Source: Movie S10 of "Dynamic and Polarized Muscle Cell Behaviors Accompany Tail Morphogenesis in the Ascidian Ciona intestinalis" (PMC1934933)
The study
The authors electroporate one-cell Ciona embryos with plasmids encoding fluorescent proteins and film the tail muscle cells live while the tail forms, in normal embryos and in embryos whose muscle development is perturbed.

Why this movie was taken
It shows the perturbed condition, for comparison with similar movies of wild type embryos. The embryo carries sna>Bix, which makes muscle precursors express the Xenopus transcription factor Bix1, and Tbx6b>PH-YFP, which labels muscle cells (shown in green). PH-YFP marks the plasma membrane; the authors use it as a readout of F-actin at the cell surface. Plasmid uptake can be mosaic, so cells may differ. Single panel, high-speed spinning disc confocal. The printed clock runs from 0 to 45 min over 10 frames (about 5 min apart if evenly spaced). No scale bar; the exact stage, the embryo's orientation and whether frames are single slices or projections are not stated for this movie.

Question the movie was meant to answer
How do the surfaces and outlines of muscle cells expressing Bix1 behave over time?

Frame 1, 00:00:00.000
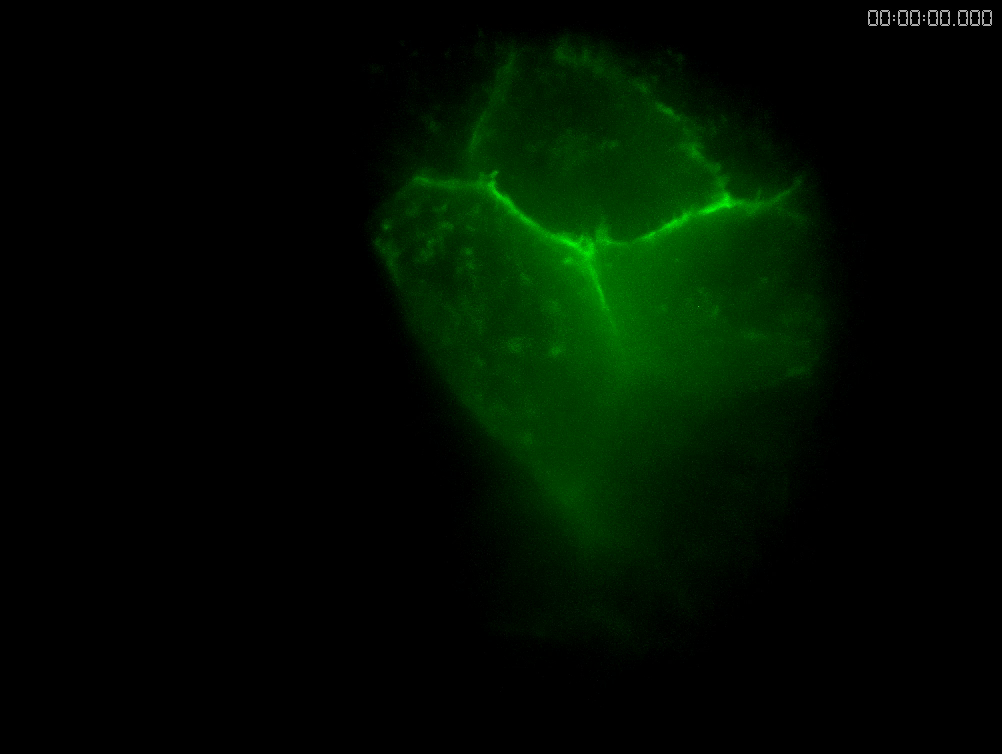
The tail muscle cells of a Ciona embryo are large mesodermal cells that stop dividing early and flank the notochord in a band on each side. In the study's wild-type movies these cells lengthen along the growing tail over about an hour while keeping their neighbours and the order of their nuclei, so the tail's muscle band extends mainly by cell elongation, which needs the cell surface to remodel without loss of cohesion. Here the sna enhancer drives Bix1, a Xenopus mesendoderm regulator, in the muscle precursors; the test is whether disturbing their program alters surface activity and shape. Tbx6b>PH-YFP is still expressed, so these cells retain at least some muscle-lineage transcription. PH domains typically bind membrane phosphoinositides, so the link to F-actin is indirect.

At the start, a few broad, polygonal cells adhere to one another. PH-YFP is strongest along the contacts between the upper cell and its two lower neighbours, partly because two membranes overlap there. Short, spiky protrusions project from these borders, especially at the cell corners, and from the upper cell's far border, suggesting locally active cortex. The left cell also carries scattered membrane patches, which could be small ruffles or protrusions seen face-on, or internalised membrane. The contact between the two lower cells fades, probably as it leaves focus. One frame cannot show whether any of these structures are dynamic.

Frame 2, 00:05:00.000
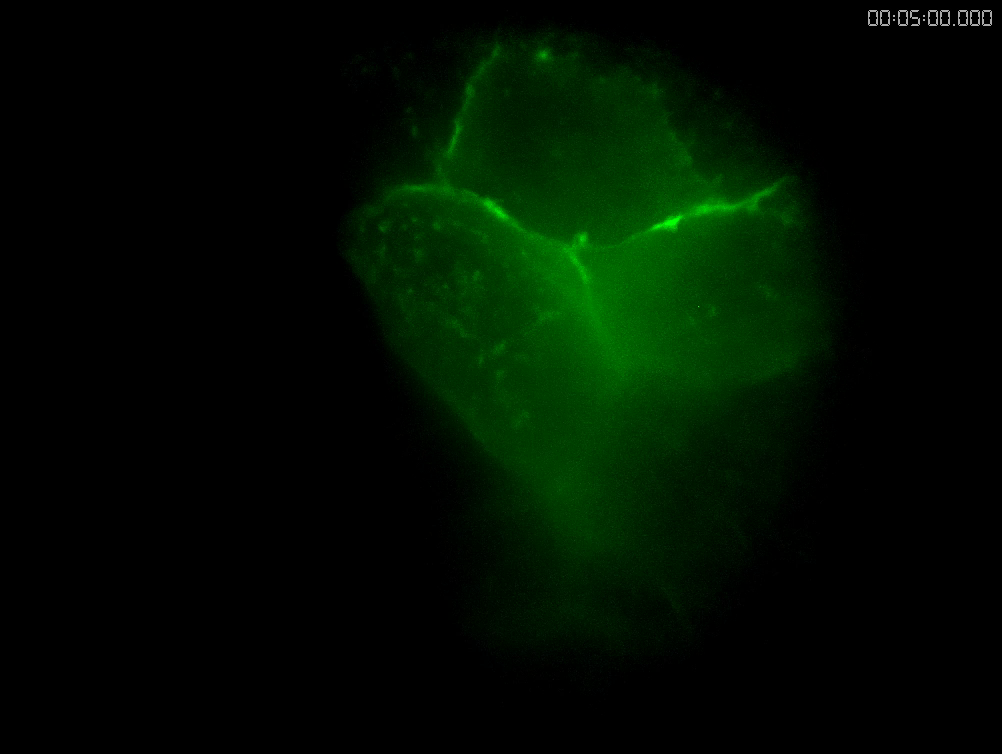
The Bix1-expressing muscle cells are remodelling their surfaces within five minutes while holding the same neighbours. On the border between the upper and left cells, the small spikes near its outer end have gone. The upper cell's left edge shifts outward by about as much as the left cell itself, so the two cells probably moved together and their shared contact has not clearly lengthened. The left cell's top edge has changed from angular to smoothly domed, and its outer margin has moved outward. Cortical tension has probably shifted along this surface, though a small drift or focal change could add to the effect.

At the central three-cell junction, the spiky cluster has resolved into one rounded knob. PH-YFP, more continuous along the contacts before, now concentrates in short segments, consistent with local membrane folding or actin-rich patches. The left cell's surface patches have rearranged, some into short streaks, which supports dynamic ruffles or protrusions without excluding moving internal membrane. The upper cell's dimmer far border may simply have left focus.

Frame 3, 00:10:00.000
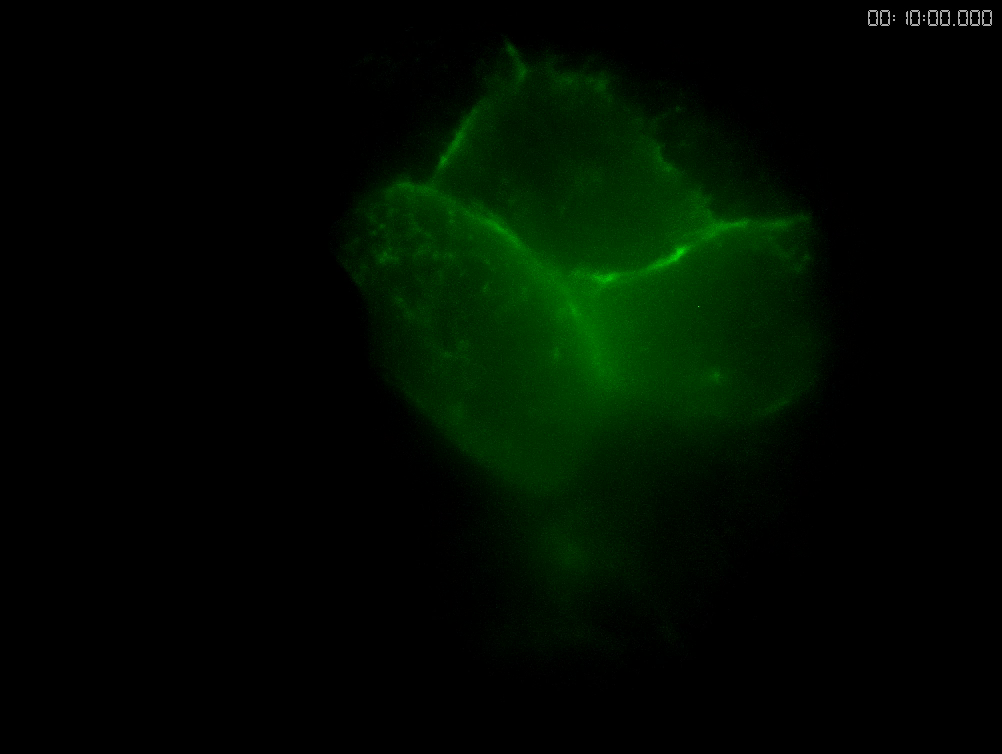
The Bix1-expressing cells keep the same neighbours but shift against the left cell's upper corner, which stays almost still. The upper cell, its border with the right cell, the three-cell junction and the right cell's lower margin all move by similar amounts in one direction, so most of this is a shared movement or tilt and need not mean that the upper cell is wedging between its neighbours. The left cell's domed top becomes a straighter slope, and its tapered lower end now looks blunt and rounded. Unequal cortical tension could deform the left cell this way, although a new optical level could also alter its outline.

The junctional knob has gone, so it was short-lived or has flattened into the neighbouring contact. PH-YFP is now brightest in patches along the upper-right contact, and softer along the upper-left one. The upper cell's far border is clear again, which supports the earlier focus explanation, and bears fine spikes. A short spike also projects from this cell's apex, between dimmer cells on either side. The left cell's membrane patches have rearranged again, so surface activity persists without any separation of the cells.

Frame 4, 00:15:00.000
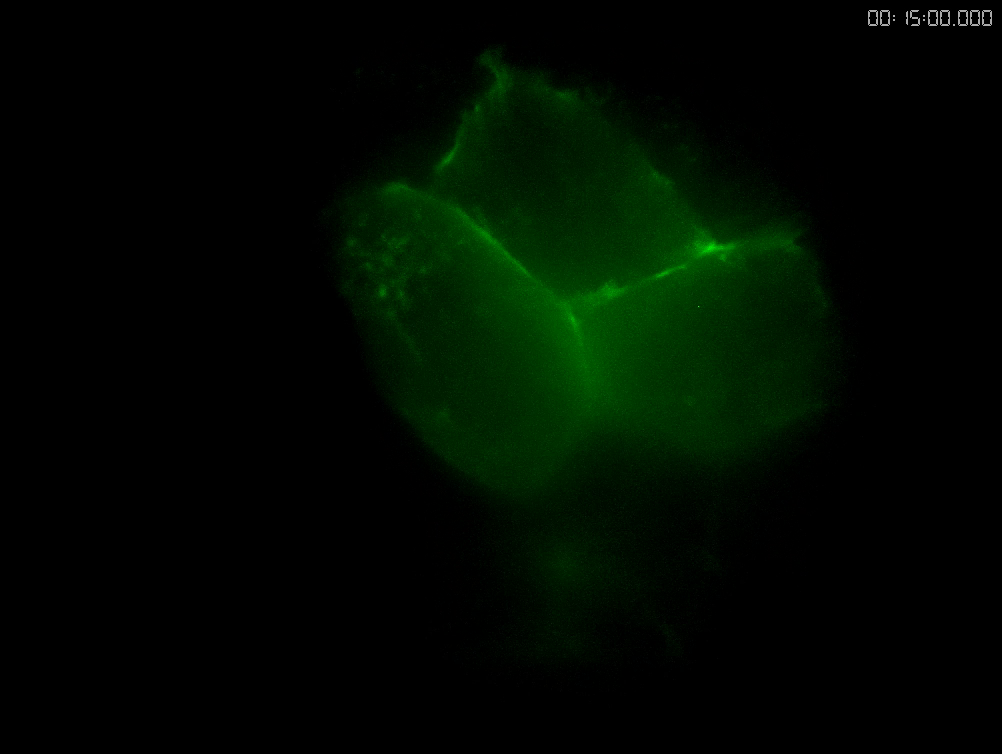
The Bix1-expressing cells keep the same neighbours while their shared borders straighten, consistent with contacts tightening or pressure evening out between the cells. The upper cell's border with the right cell changes from a sagging curve to a nearly straight line, its border with the left cell also straightens, and its bowed far border flattens inward, making the cell more angular. The central junction again moves toward the lower cells while the left cell's upper corner stays put. The right cell's lower margin moves the same way, so tilt or collective movement still contributes.

PH-YFP redistributes along the upper-right contact: the earlier bright patches give way to a ruffled tuft near the centre and a spiky accumulation at its outer three-cell corner, probably local membrane folding or actin-rich protrusion. The single spike at the upper cell's apex has become a ruffled tuft, and this cell's left edge becomes jagged, while spikes on its far border diminish. The left cell's patches now cluster near its outer side, so surface activity shifts location without the cells separating.

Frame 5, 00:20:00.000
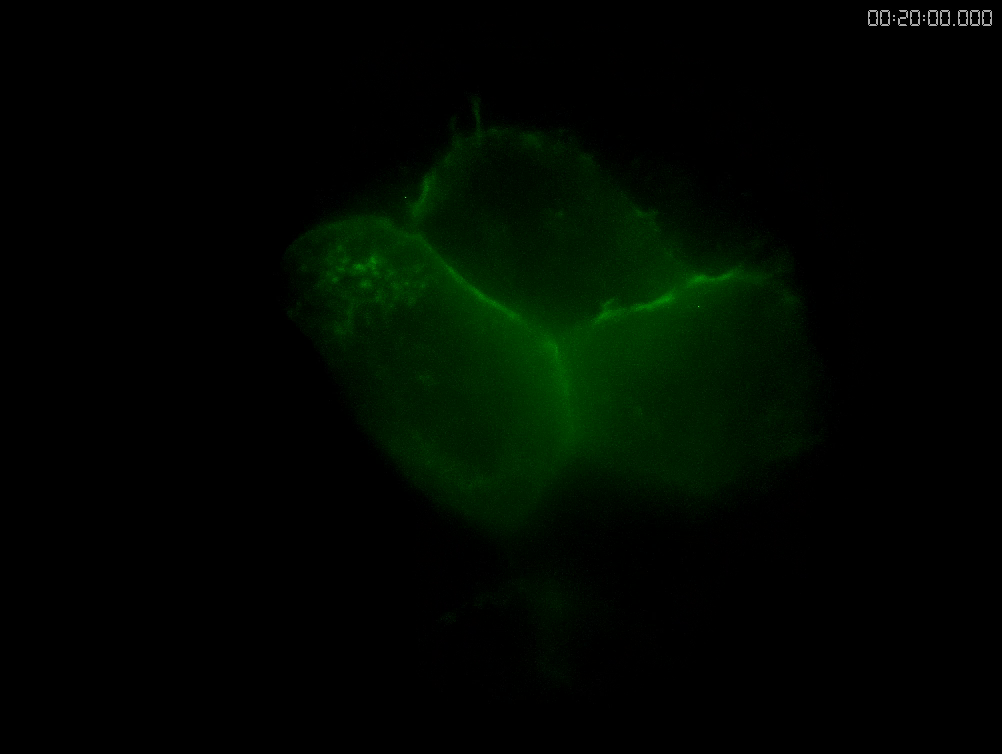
The Bix1-expressing cells stay attached but change shape individually. The upper cell rounds and shortens, its top coming down further than the central junction, while the left cell's upper end bulges outward into a blunt lobe. The central junction and the right cell's lower margin shift together, so drift or tilt accounts for part of the movement. The excess may reflect uneven cortical tension, although a new optical level could also alter these outlines.

The upper cell's tufted apex gives way to fine, filopodium-like projections, and its ruffled left edge lies closer to the left cell. PH-YFP at the outer three-cell corner changes from a spiky accumulation to a smoother, wavy line, whereas a forked protrusion stands close to where the tuft nearer the centre was. Either that tuft has lasted five minutes, or the same stretch of contact has protruded again; in the study's wild-type PH-YFP movie, spikes on contacts change visibly within about 30 s, so renewal is plausible. Membrane patches spread across the left cell's bulging end, consistent with local ruffling, though internal membrane remains possible.

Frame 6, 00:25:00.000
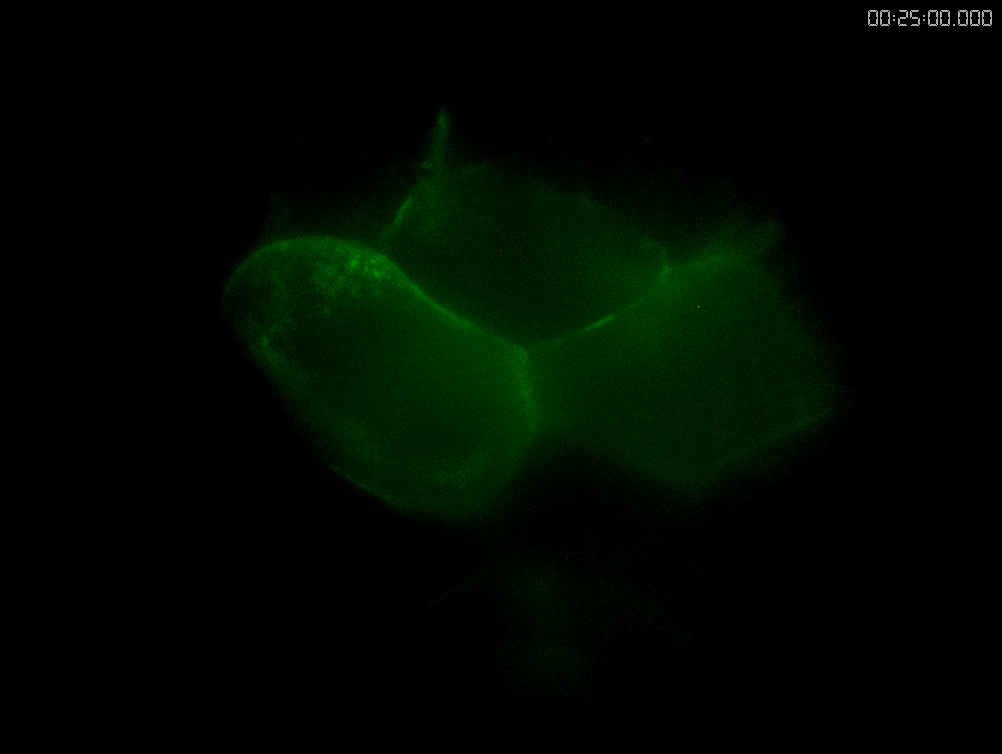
The Bix1-expressing cells stay joined but deform in different directions. The left cell pushes its blunt lobe further outward into a smooth dome, while the upper cell flattens and the right cell broadens. The left cell and central junction shift away from the right cell, whose far margin moves the opposite way and whose lower edge stays nearly still, so uniform drift cannot explain it. Uneven cortical tension, with internal pressure bulging the less restrained free surface, is a plausible cause; tilt could still contribute.

PH-YFP now outlines the dome's rim, and the left cell's patches concentrate where the dome meets the upper cell, suggesting ruffling there, although a new optical level could also sharpen the rim. The upper cell's fine projections are replaced by one longer, thicker spike. Its forked tuft against the right cell has gone, leaving a smooth, curved contact with one short bright segment, while a hooked fold appears farther out.

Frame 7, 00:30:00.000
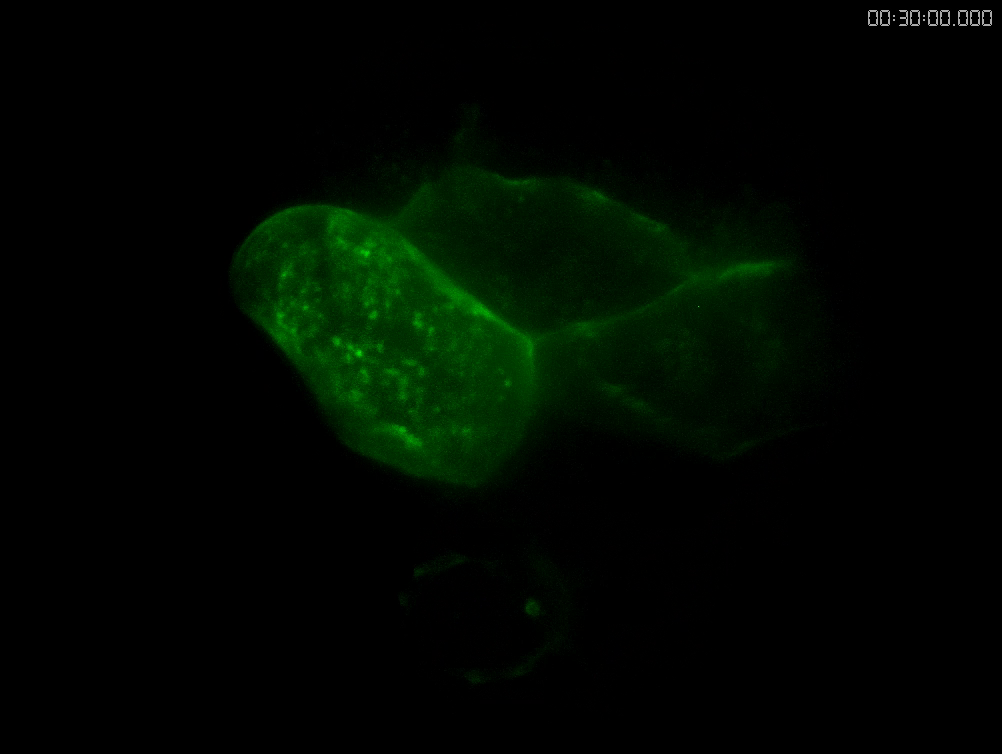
The Bix1-expressing cells remain joined, but the focal level has probably changed relative to them, so much of what appears new may have been present already. The left cell's face is now covered with PH-YFP puncta and short streaks, plus a curved ridge near its lower end, as expected if its outer surface came into view. These are probably small ruffles or protrusions seen face-on, though internalised membrane remains possible, and their sudden spread need not mean greater activity.

The left cell's dome and lower end both shift toward the upper cell while the central junction barely moves, so its lobe has not clearly grown. Its contact with the right cell, long and distinct five minutes ago, now looks shorter and dim on the right cell's side; loosening and loss of focus are both possible. The upper cell's far border is sharp and gently wavy, its long spike is only a faint trace, and the hooked fold is gone, leaving a smooth contact with the right cell. PH-YFP is brighter beyond the outer three-cell corner, where the right cell meets the next cell along. A separate, rounded cell outline with one bright spot sharpens below from earlier haze, supporting the focal explanation.

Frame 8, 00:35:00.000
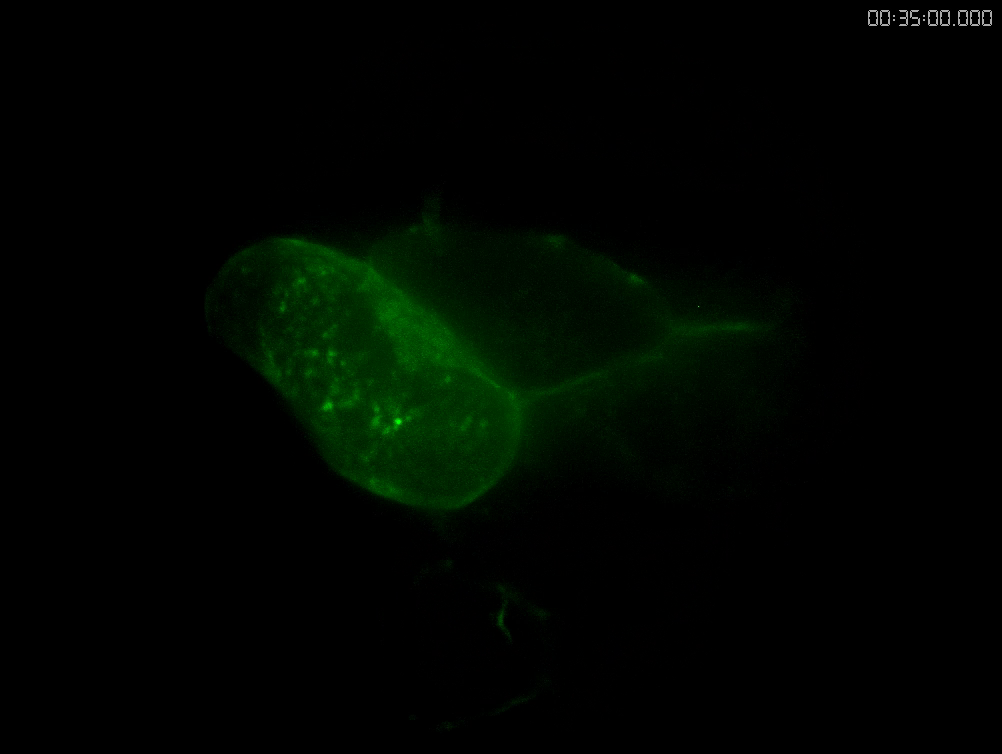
The Bix1-expressing cells still hold together, but the left cell's lower end rounds up and its visible contact with the right cell shrinks to roughly half its length of ten minutes ago. The upper cell and its contacts move down nearly as a unit, so drift or tilt explains most of that movement. The left cell's lower edge moves much less than the central junction, however, leaving a shorter, smoothly curved end where there had been a corner. Cortical tension could round a weakly held surface like this, although the fading of the right cell's lower border shows that focus has probably shifted again.

PH-YFP along the upper–left contact has spread from a line into a broad, sharp-edged sheet over the left cell. This is probably the shared contact seen obliquely, or a flat protrusion of one cell overlapping the other. Fewer puncta stand out, mostly along the side away from the upper cell, while the left cell's outermost tip is smooth and nearly free of them; its curved ridge is gone, so its ruffles have probably rearranged again. The projection at the upper cell's apex is now a short, broad stub. The separate cell's bright spot gives way to a bent streak.

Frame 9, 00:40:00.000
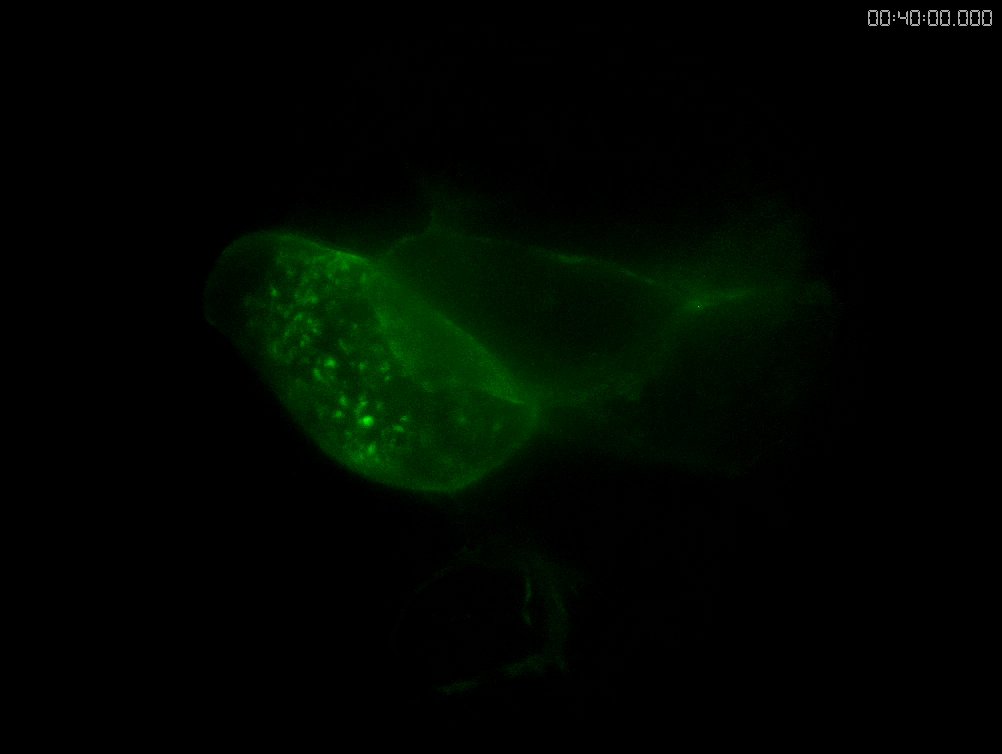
The Bix1-expressing cells remain attached, but the left cell's lower end loses the rounded shape it had five minutes ago and tapers to the central junction. Its free edge flattens into a facet that runs almost up to that junction, so the left and right cells now visibly meet only along a short stretch. The left cell's lower edge moves up while the junction moves slightly down and outward, so uniform drift cannot explain the change. Tension at the contact may draw out the corner as the two cells lose contact, although a new optical level could also reveal it, and the earlier rounding was at most short-lived.

The sheet along the upper–left contact persists and broadens toward the central junction, while its inner edge stays nearly in place. This favours an obliquely viewed contact over a rapidly advancing protrusion, without excluding a stable overlap. PH-YFP puncta become brighter and denser over the left cell's outer half, short of its smooth tip, consistent with continued ruffling, though internal membrane or focus could contribute. The upper cell's far border is now a smoother line and its stub a thin peak, while its contact with the right cell blurs, probably through defocus.

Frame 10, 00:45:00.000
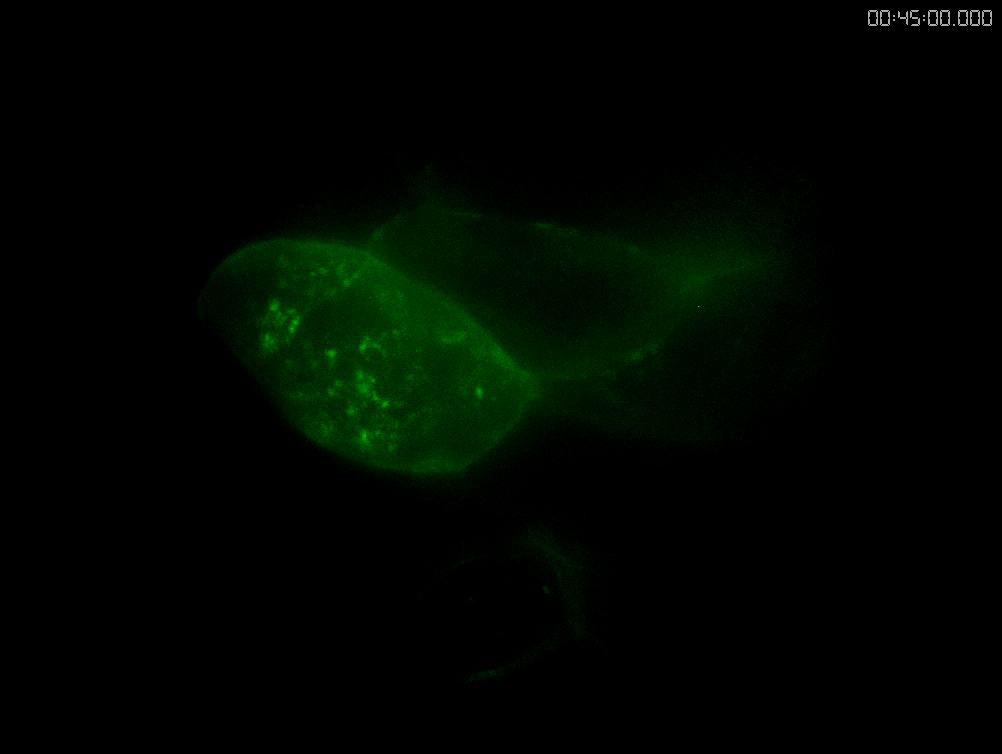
The Bix1-expressing cells move together while the left cell flattens. The central junction, the upper cell's far border and the lower margins of the left and right cells all rise, so drift or tilt explains most of this. The left cell's dome top instead sinks slightly and its outer tip extends a little, leaving the cell shallower, though a new optical level could contribute. Its lower facet persists with a sharper corner, so that shape was more than a momentary view.

The sheet beside the upper–left contact loses its sharp inner edge and becomes a soft band with a short streak. An obliquely viewed contact leaving focus could explain this, but so could a retracting overlap. PH-YFP puncta regroup into clusters and a small arc, with a bright spot near the junction, consistent with continuing ruffling or moving internal membrane. The right-hand contact regains a patchy line while its outer corner blurs.

Over 45 minutes, the cells' surfaces keep changing and outlines deform. The left and right cells end up visibly meeting only close to the central junction, yet no pair clearly separates and no neighbours exchange.

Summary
Ciona tail muscle cells normally lengthen along the tail while keeping their neighbours, as the study's wild-type movies show. Here Bix1 is driven in the muscle precursors, and PH-YFP reports their membrane and, indirectly, cortical actin.

At 0 min, three broad cells meet along bright, spiky contacts. From 5 to 10 min, the spikes give way to a brief knob and then to patches, while the left cell's outline smooths and the upper and right cells shift together past its upper corner. From 15 to 20 min, tufts and fine projections form at contacts and at the upper cell's apex. By 25 min, the left cell bulges into a dome and the upper cell bears one long spike, seen as a stub by 35 min. From 30 min, puncta cover the left cell's face, partly because focus changed. A sheet beside its contact with the upper cell is sharp at 35–40 min and soft at 45 min. The left cell's lower end is round at 35 min and faceted by 40–45 min, while its visible contact with the right cell shortens.

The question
The movie answers this partly. Bix1-expressing cells keep active surfaces: membrane spikes, tufts and patches at their contacts change between successive frames (0–25 min), and puncta regroup on the left cell (30–45 min). Their outlines bulge, flatten and become angular, most clearly in the left cell (0, 10, 25, 35 and 45 min), yet no cells clearly separate or exchange neighbours. Drift, tilt and focus changes, especially from 30 min, blur how much is true deformation. The study's wild-type PH-YFP movie (10 min, about 30 s apart) also shows spikes along contacts and puncta and streaks on cell faces, many changing between frames, so Bix1 does not abolish these kinds of activity. Whether it changes their amount, direction or lifetime cannot be judged, because the two movies differ in sampling and in how the cells are viewed. Five-minute sampling cannot follow individual protrusions, and PH-YFP does not measure F-actin directly.

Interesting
1. The visible contact between the left and right cells stays long through 25 min, then shortens stepwise to about a quarter of that length by 45 min. The cells could be losing adhesion there, or the contact may have left focus, since the shortening begins as the focal level seems to change. Confidence is low. Z-stacks with a cadherin or second membrane marker would tell.

2. PH-YFP shifts from mainly contacts early to mainly puncta on the left cell's face late, sparing its smooth outer tip. These could be ruffles or endocytic membrane, and refocusing probably explains part of the shift. Confidence is moderate that puncta rearrange, low on their identity. Faster z-stacks with an F-actin probe and an endocytic dye would separate these.

3. Something projects from the upper cell's apex from 10 min on: a spike, a tuft at 15 min, fine filaments at 20 min, a thick spike at 25 min, a stub at 35 min and a thin peak at 40 min. This corner may protrude repeatedly, or it may hold one lasting retraction fibre or a border between dimmer neighbouring cells seen edge-on. Confidence is moderate that the site recurs, low on the cause. F-actin imaging every few seconds, in wild-type and Bix1 cells with all cells labelled, would test this.

